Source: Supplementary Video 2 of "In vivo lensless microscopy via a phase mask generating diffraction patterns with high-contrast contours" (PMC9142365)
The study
The authors build a lensless microscope (Bio-FlatScope), in which a phase mask replaces the lens and images are computed from the sensor data, and test it on living tissue.

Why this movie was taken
It is part of the test in awake, head-fixed mice on a freely moving treadmill. Wild-type C57BL/6 mice were injected with AAV9-CamKII-GCaMP6f in motor cortex and imaged through a cranial window; GCaMP6f is brighter when calcium rises. A brushing touch to the back was given about every 30 s. Left: greyscale reconstruction with six outlined regions. Right: heat map of the same field, scale 0 to 1 (the exact quantity is not stated). Below: a trace in cm/s, evidently treadmill velocity, then ΔF/F for regions 1 to 6 in matching colours. The full traces are always drawn; a white vertical line marks the current time. The recording lasts about 2 min, probably taken at 10 Hz. Haemodynamic changes were not corrected for. Scale bar 100 µm; time bar 20 s.

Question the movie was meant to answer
What calcium signals can the lensless microscope record in different cortical regions, and how do they relate to the animal's movement?

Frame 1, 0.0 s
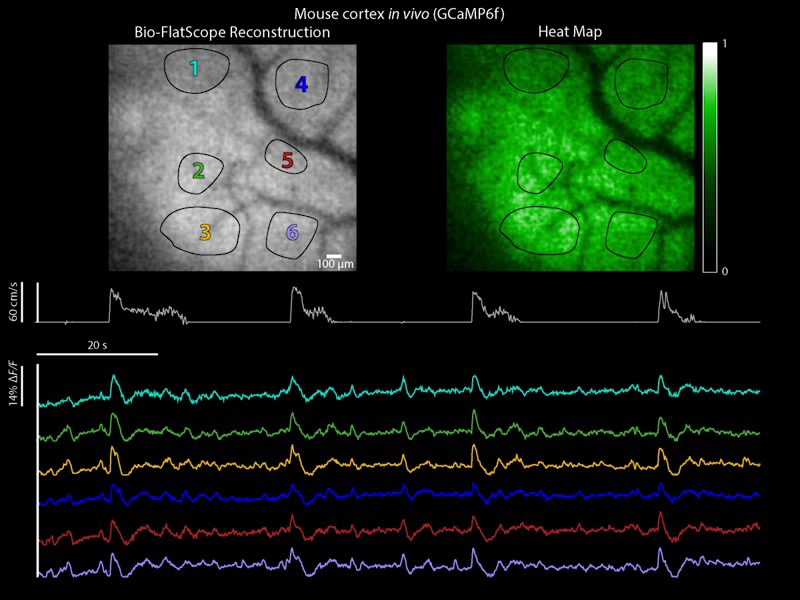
The mouse is standing still, and its motor cortex is in a resting state: the velocity trace is flat at the cursor and ΔF/F in all six regions sits low. The fluorescence comes from neurons expressing GCaMP6f under CamKII, mostly excitatory pyramidal cells. Spikes open voltage-gated calcium channels, and calcium-bound GCaMP6f brightens within tens to hundreds of milliseconds, then fades more slowly. Each region is some 200 µm or more across, so it pools many cell bodies, dendrites and axons rather than reporting single neurons. Branching surface vessels stay dark because haemoglobin absorbs light; they supply this tissue and can dilate when it becomes active.

The heat map is brightest around regions 2 and 3 and dimmer in 4, across the large vessel. Since the vessels still show in it, this pattern probably includes uneven expression or illumination as well as activity.

The experiment probes how touch-evoked running engages these populations. The pre-drawn traces show four runs, near 12, 42, 72 and 103 s, each with a calcium peak in every region, smallest in 4, and usually a dip afterwards that uncorrected blood flow could deepen. A shared peak near 61 s comes without a run, so cortical activity is not tied to locomotion alone.

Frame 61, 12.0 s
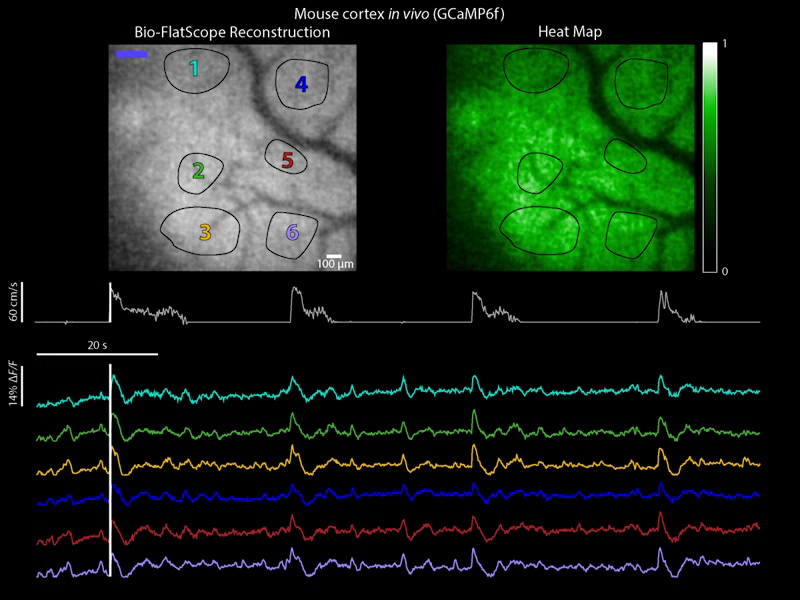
The mouse has just bolted from rest, and its motor cortex is at the foot of the first large, shared calcium rise. A marker now appears on the reconstruction, probably signalling the back touch, as treadmill velocity jumps toward roughly 50 cm/s. All six ΔF/F traces turn steeply upward at the cursor, but the heat map is not yet brighter: the response has barely begun.

Probably touch input relayed through thalamus and somatosensory cortex, the motor command and an arousal surge all drive pyramidal cells within the same fraction of a second. Touch and running start too close together here to separate.

The preceding rest was not silent. A shared calcium rise began near 3 s, peaked near 5 s at about 4% in regions 2, 3 and 6, and then dipped below its neighbouring level near 6 s. A tiny treadmill twitch near 4.7 s comes late in this rise, so a posture shift may have been building before the wheel moved, or network activity may have preceded the movement. A smaller transient near 10.5 s, clearest in 2, 3 and 6, came with the wheel still, suggesting spontaneous activity or movement the treadmill misses.

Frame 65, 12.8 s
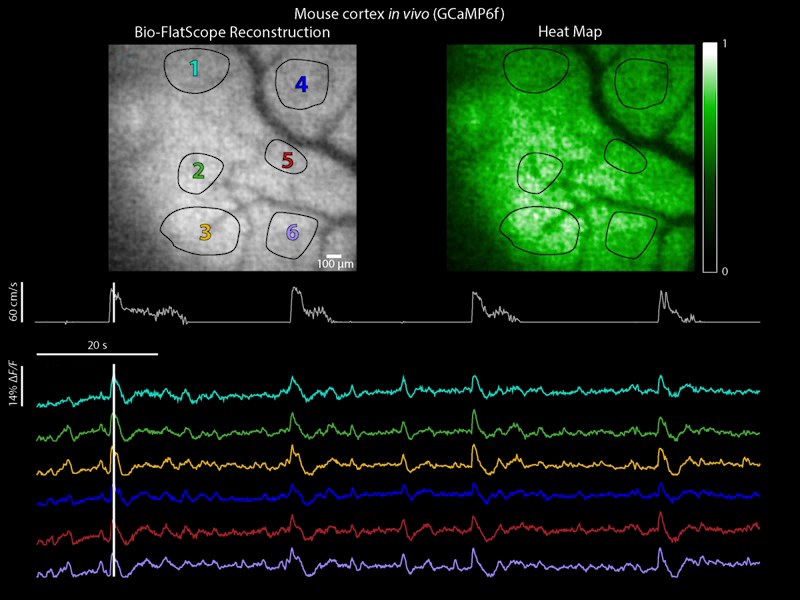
The motor cortex has reached the top of its first shared calcium response, about 0.6–0.8 s after the wheel began to move. The heat map has brightened clearly around regions 2 and 3, in the tissue between 2 and 5, and in the part of 6 nearest the vessel; the displayed image refreshes only about every 0.6 s, so the whole rise appears in a single step. ΔF/F has climbed some 6–7% in most regions and about 4% in region 4. Many pyramidal cells probably fired together in a burst, loading GCaMP6f with calcium faster than pumps and exchangers could clear it.

The touch marker has gone while the mouse is still near top speed, so the response outlasts the marked touch, through running, arousal or slow indicator decay. Blood flow usually lags activity by a second or more, and no vessel has changed yet relative to the tissue beside it, so blood is unlikely to cause most of this rise. The vessels stay in place to within about a micrometre, arguing against sideways brain movement.

Region 1 stays dim on the map despite a large ΔF/F peak: its baseline is low, so map brightness does not rank activity. Region 4 responds least by both measures.

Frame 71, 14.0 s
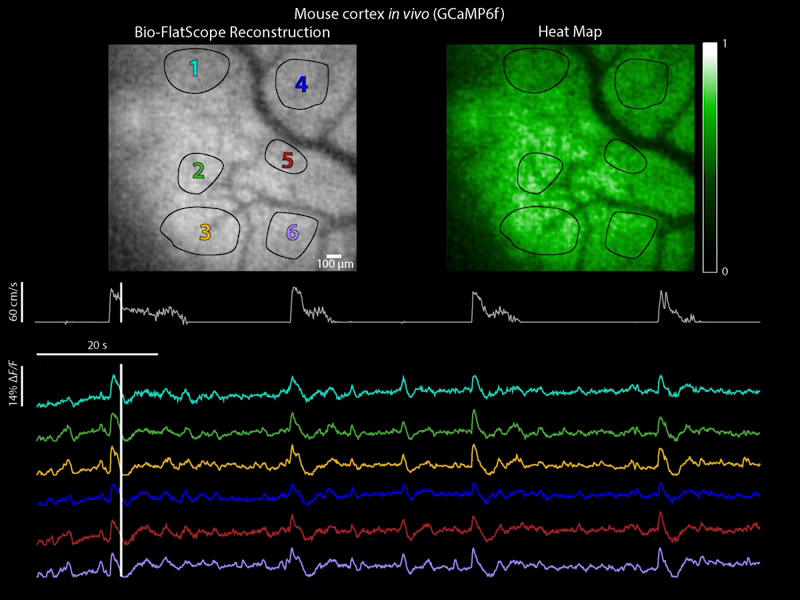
The motor cortex is losing its shared calcium signal while the mouse is still running, so this response follows the touch and the start of the run rather than locomotion throughout. The heat map stays mostly bright until about 13.2 s, then dims clearly by 13.8 s around regions 2 and 3 and in region 6, as all six ΔF/F traces fall. Speed has dropped only to roughly 30 cm/s.

Probably the synchronous burst has ended: pyramidal firing falls as inhibition and adaptation take hold, calcium is pumped out, and GCaMP6f dims over a few hundred milliseconds. Regions 3 and 6 are already back near the level they held just before the run and still falling.

One thin vessel branch, running between regions 3 and 6 and on toward the tissue between 2 and 5, has begun to darken relative to the tissue beside it, from about 9% to nearly 13% below. The larger vessels do not change, which a focus shift would not readily spare. This branch is probably an arteriole filling with more blood, so absorption may start to pull the signal down together with falling calcium.

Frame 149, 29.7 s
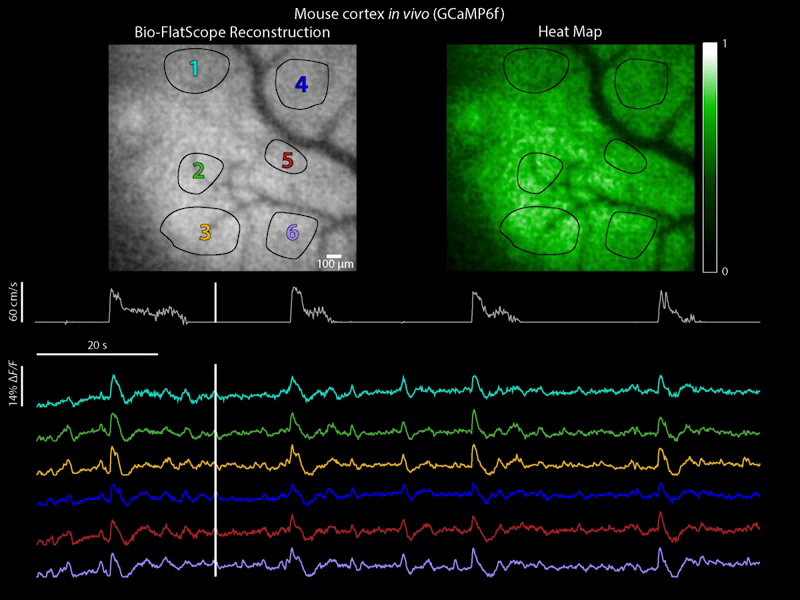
The motor cortex has passed through its dip and returned to small, shared calcium fluctuations, although the mouse kept moving for about 11 s of this interval. ΔF/F bottoms near 14.2–14.9 s and is back near its pre-run level by roughly 16–17 s while speed stays near 15–20 cm/s, so steady locomotion does not sustain the large signal. The first peak therefore fits the abrupt start, with its touch and arousal, better than continued stepping.

The vessel branch between regions 3 and 6 is darkest near 14.4–15 s, just when ΔF/F is lowest, and lightens as ΔF/F recovers. It darkens again from about 19 s, apart from a brief lightening near 21 s, and clears by about 27.5 s, some 3 s after the mouse stops. Probably this arteriole dilates after the burst and again during continued running. That supports passing blood absorption as part of the dip, though brief neural suppression remains possible.

Small transients near 21.5 and 25 s accompany a slight speed-up and the stop, and could reflect changes in gait or posture. The wheel is still after about 25 s, yet another small rise falls at the cursor, probably spontaneous activity or movement the wheel misses.

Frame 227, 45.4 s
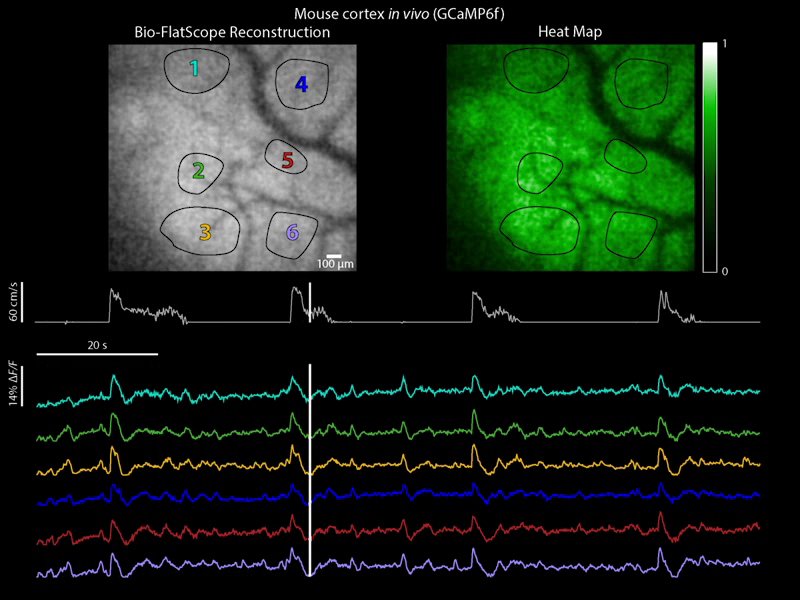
The motor cortex has repeated its start-of-run response and is again in the dip that follows, while the mouse keeps moving. During the preceding rest, calcium showed only small fluctuations. The wheel then jumped from about 41.9 s, and the touch marker was present in the image shown at 42.1 s, so this bolt too came with a touch. All six ΔF/F traces peaked near 42.2 s, and the heat map had brightened in the same patches around regions 2 and 3, between 2 and 5, and in 6. That repeatability points to a network recruited as a whole.

Small rises about half a second before the wheel moves, clearest in 3 and 6, could be spontaneous firing, movement preparation or a touch that began before the marker was drawn.

The signal falls, with a shoulder in region 3, while speed is still high, again tracking the transition more than running speed. At 45.4 s the tissue is dimmer than at rest. The branch between regions 3 and 6 again darkened most near 44.5 s, some 2.6 s after onset and at the bottom of the dip, while the larger vessels did not change. In other mice, arterial haemoglobin in somatosensory cortex peaked about 3 s after running began (PMC11931294). Dilation and blood absorption are therefore likely contributors; suppressed firing could add to them.

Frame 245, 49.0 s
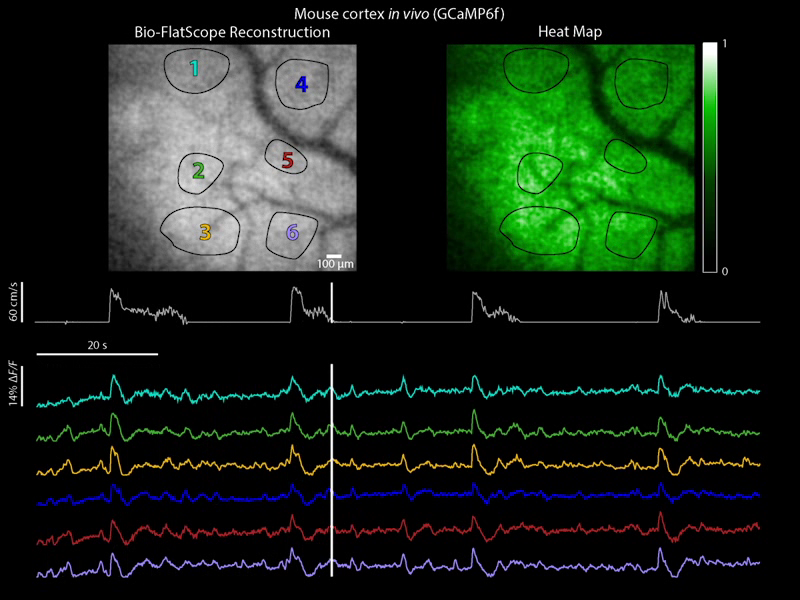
The motor cortex has climbed out of its post-onset dip and is at the crest of a second, small calcium rise as the mouse comes to a stop. The recovery comes in two steps. All six ΔF/F traces first return to their pre-run level by about 46 s, roughly 4 s after run onset, while the wheel still turns at about 15–20 cm/s, so stopping does not trigger it. That timing is close to the first run, which lasted far longer; the dip therefore seems timed from the onset.

The branch between regions 3 and 6 lightens over the same seconds, from about 14% to 10% darker than its surroundings. Such a parallel return fits extra blood draining away, with firing possibly resuming as well.

The second step rises from about 47.5 s and peaks near 48–49 s in every region as the wheel slows and halts, brightening the map around 2 and 3 and between 2 and 5. A similar small rise came near the stop at 25 s. It could reflect braking or a posture change, but two examples could be chance.

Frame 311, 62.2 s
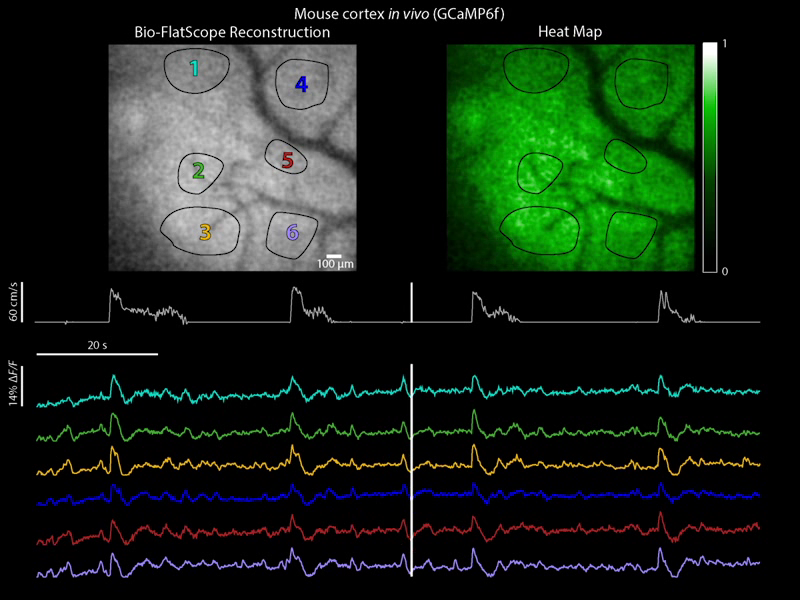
The motor cortex has just passed through a shared calcium transient without a run and is now in a dip like those after running starts. During rest, a smaller shared rise peaked near 52 s, largest in region 1, with only a minute wheel twitch. Near 60.6 s all six ΔF/F traces peaked together, and by 62 s they had fallen 1.5–3.5% below their earlier resting level, with the heat map dimmer around regions 2 and 3 and between 2 and 5.

A tiny treadmill twitch just precedes this peak too, so neither event was movement-free. No touch marker appears and the time falls outside the roughly 30 s touch schedule, which suggests a self-generated startle, posture shift or brief arousal. Region 1 reaches about three quarters of its size at running onsets, while 2 and 3 reach somewhat under half, so the balance between populations can change.

The dip cannot require running. The branch between regions 3 and 6 also darkens, by about 3% and most near 61.9 s, just over a second after the peak. The dip more likely follows the neural burst itself, with arteriole dilation and blood absorption contributing and suppressed firing possible.

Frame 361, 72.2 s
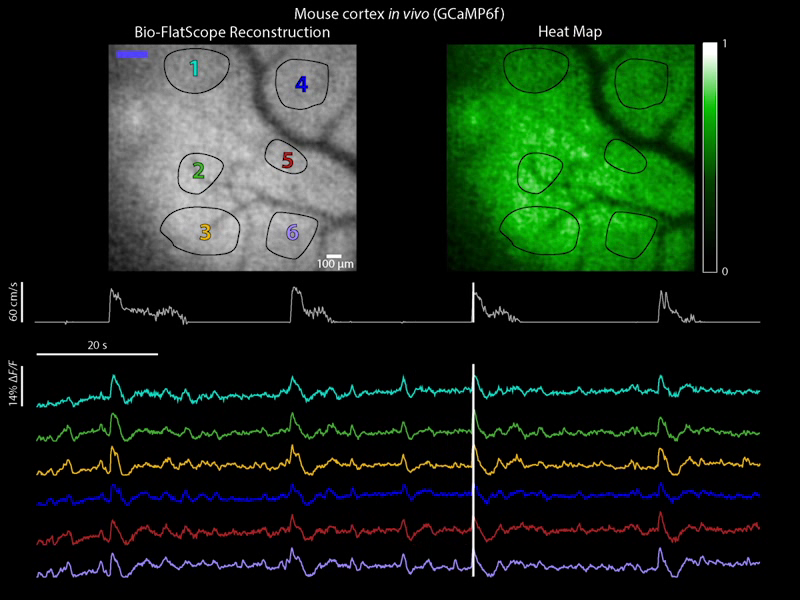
The motor cortex has recovered from the dip, rested for several seconds, and is now entering its third shared response. The touch marker is back just as the wheel jumps from rest and all six ΔF/F traces turn sharply upward, again too close together to separate touch, motor command and arousal.

ΔF/F had climbed back between about 62.4 and 64 s, some 2–3.5 s after the 60.6 s peak, a little sooner than after run-onset peaks. The branch between regions 3 and 6 had lightened to rest by about 62.5 s and had never darkened as much as after a run, which fits a smaller burst drawing less added blood. Most of the heat map's brightening since the dip is this recovery, so the new response hardly shows in it yet.

With the wheel still, a broad hump near 65 s was shared by most regions, largest in 4, 5 and 6. A small rise near 69 s was strongest in 6, weaker in 3 and 5, and had little counterpart in 1, so populations also fluctuate partly on their own. No clear, shared rise precedes this start, so the one before the second run was probably not a consistent preparatory signal.

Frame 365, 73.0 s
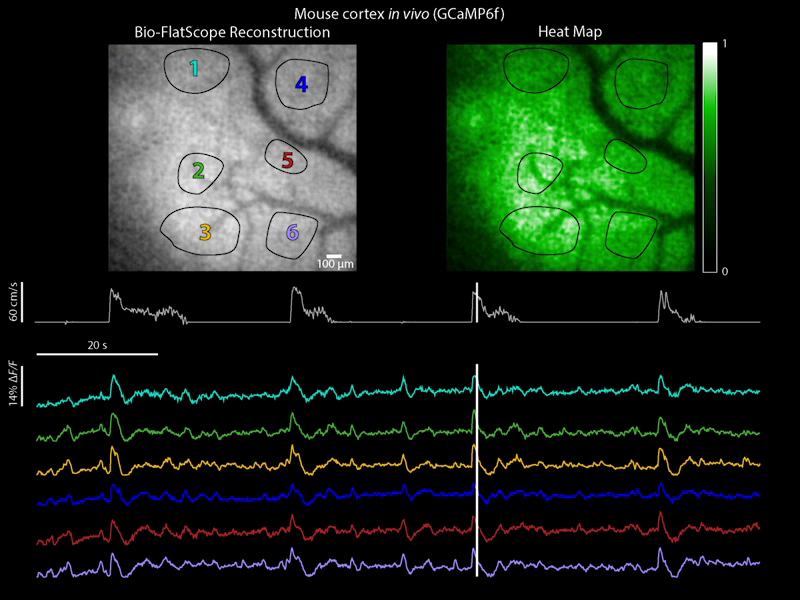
The motor cortex has fired its third shared response and is now just past its peak, with the mouse still running at roughly 40 cm/s. About 0.6 s after the image with the touch marker, the heat map has brightened strongly around regions 2 and 3 and the tissue above 2, more modestly between 2 and 5, and least in 4. The ΔF/F peak itself fell near 72.3 s, between displayed images, so the traces are already declining at the cursor.

The same patches thus respond for a third time, with peaks averaging 5–6% across regions as in the first two runs, so these three starts show no obvious habituation. Probably each touch and bolt again synchronises many pyramidal cells, though uneven expression or illumination also makes some patches look stronger.

The small vessel crossing region 2 stands out more against the brighter tissue. That contrast needs no dilation, so vessel visibility alone is a weak sign of blood-volume change.

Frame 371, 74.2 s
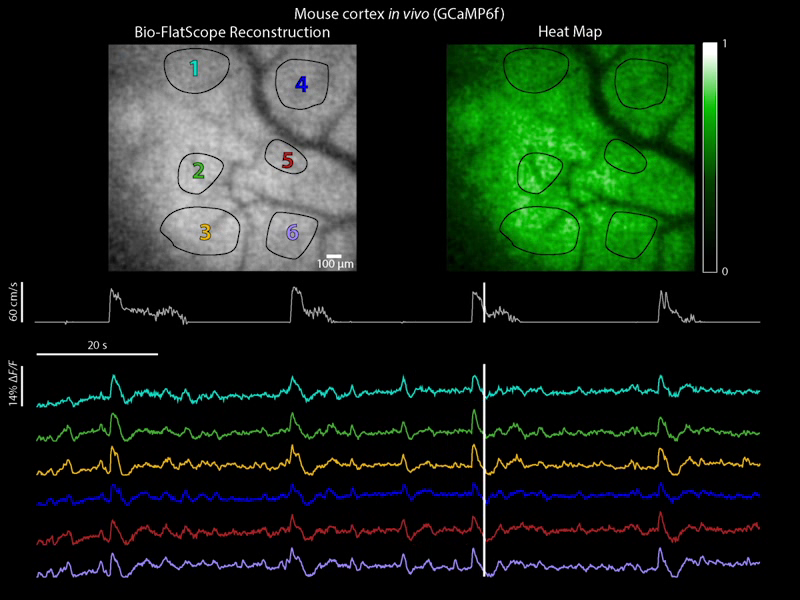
The motor cortex is losing its third shared calcium response and entering the now familiar dip, about 2 s after the touch and bolt. The heat map is already clearly dimmer by 73.4 s around regions 2 and 3 and in the tissue above 2, and dims further in the image shown at 74.0 s, as all six ΔF/F traces approach their low point. On the map, region 4, which gained least, also loses least.

Most of this fall fits the end of a brief pyramidal burst: calcium is cleared and GCaMP6f dims within about a second. Falling below the pre-run level needs something more, and the branch between regions 3 and 6 has darkened relative to its surroundings, from about 7.5% just before the run to 12% now. Added blood is therefore probably steepening the fall.

The mouse slows from roughly 40 to 20 cm/s meanwhile, so this interval alone cannot separate decay from slowing. The similar timing in the first two runs again favours a sequence set by the onset.

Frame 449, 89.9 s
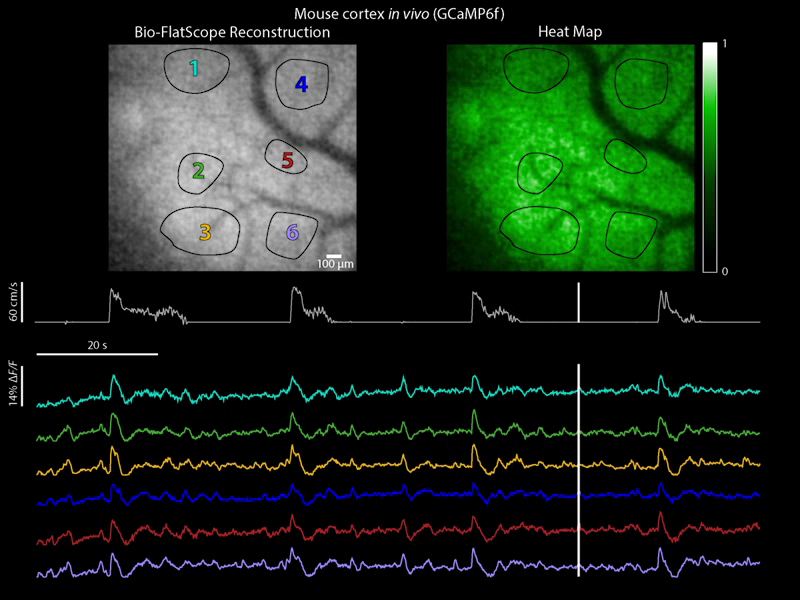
The motor cortex has recovered from its third dip and settled into quiet rest. ΔF/F returns to about its pre-run level by roughly 76 s, some 4 s after onset, while the mouse is still stepping. A third recovery during continued running strengthens the case for a sequence timed from the onset.

Two small rises follow during stepping. The first peaks near 76.5 s as speed picks up slightly. The second peaks near 79–80 s as the wheel slows to a stop; it is clearest in regions 2 and 3, at about 3%, and present in all six. The heat map is brighter in 2, then dims by about 81 s. With similar rises near 25 and 49 s, stopping looks less like coincidence: braking or a posture change may recruit these populations. Later fluctuations are small, including one near 83 s and one at the cursor, clearest in 1 and 5, with the wheel still.

The branch between regions 3 and 6 was darkest near 74.5 s, at the bottom of the dip, and lightened with the recovery. It darkened again more weakly until about 81 s, then returned to rest by 82 s. It thus tracks both the dip and the running, as expected of an arteriole that dilates after the burst and stays somewhat open until the mouse stops.

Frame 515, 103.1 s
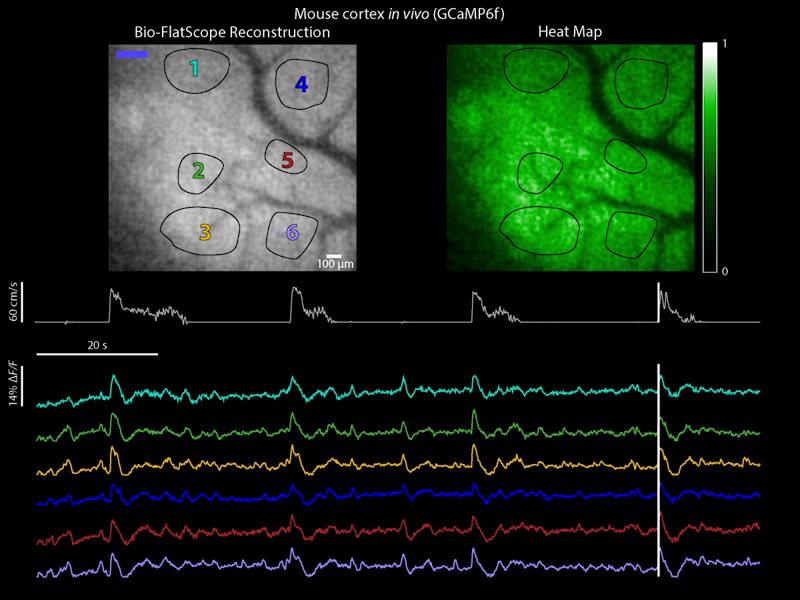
The motor cortex has passed through about 13 s of quiet rest and is now entering its fourth shared response. With the wheel still, ΔF/F stays near baseline apart from small transients; the clearest come in close succession near 98.6 and 99.4 s and are shared by most regions. The wheel shows at most a barely detectable flicker then, far weaker than the twitch near 60 s, so spontaneous population activity, or whisking and posture shifts the wheel hardly senses, are likely sources. The heat map hardly changes.

At 103.1 s the touch marker is back as the mouse bolts and all six ΔF/F traces turn sharply upward. The preceding transients ended some seconds earlier, again giving no sign of a preparatory build-up. All four runs have now started with the touch marker, so the movie offers no untouched run for separating touch from locomotion.

The traces just ahead show region 2 peaking lower than in the third run and region 5 higher, so the shared burst probably recruits local populations in varying proportions.

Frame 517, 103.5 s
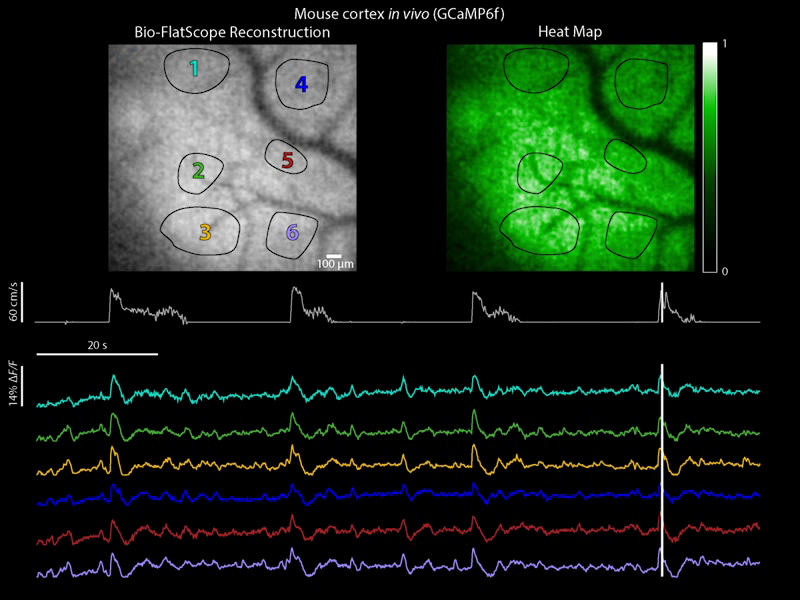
The motor cortex has fired its fourth shared response, going from foot to just past its peak within one step of the display, about 0.6 s; ΔF/F peaked near 103.1 s. The heat map brightens strongly in the familiar patches: regions 2 and 3, the tissue above 2, between 2 and 5, and the edge of 6 nearest the vessel. Regions 1 and 4 change less on the map. Probably touch, motor command and arousal have again synchronised many pyramidal cells, and the touch marker has already gone.

The rise is too fast and too large for blood flow to be its main cause. The small vessels crossing 2 and 3 stand out more within this time, but the branch between 3 and 6, which darkens after each earlier run onset, has hardly changed relative to its surroundings. That supports contrast against brighter tissue rather than dilation at this moment.

This run offers a useful test: the mouse is around its first speed peak, and the trace shows a second, similar burst about a second later. The ΔF/F traces mostly fall through it with no comparable second peak, so acceleration during running recruits these populations less than leaving rest with a touch.

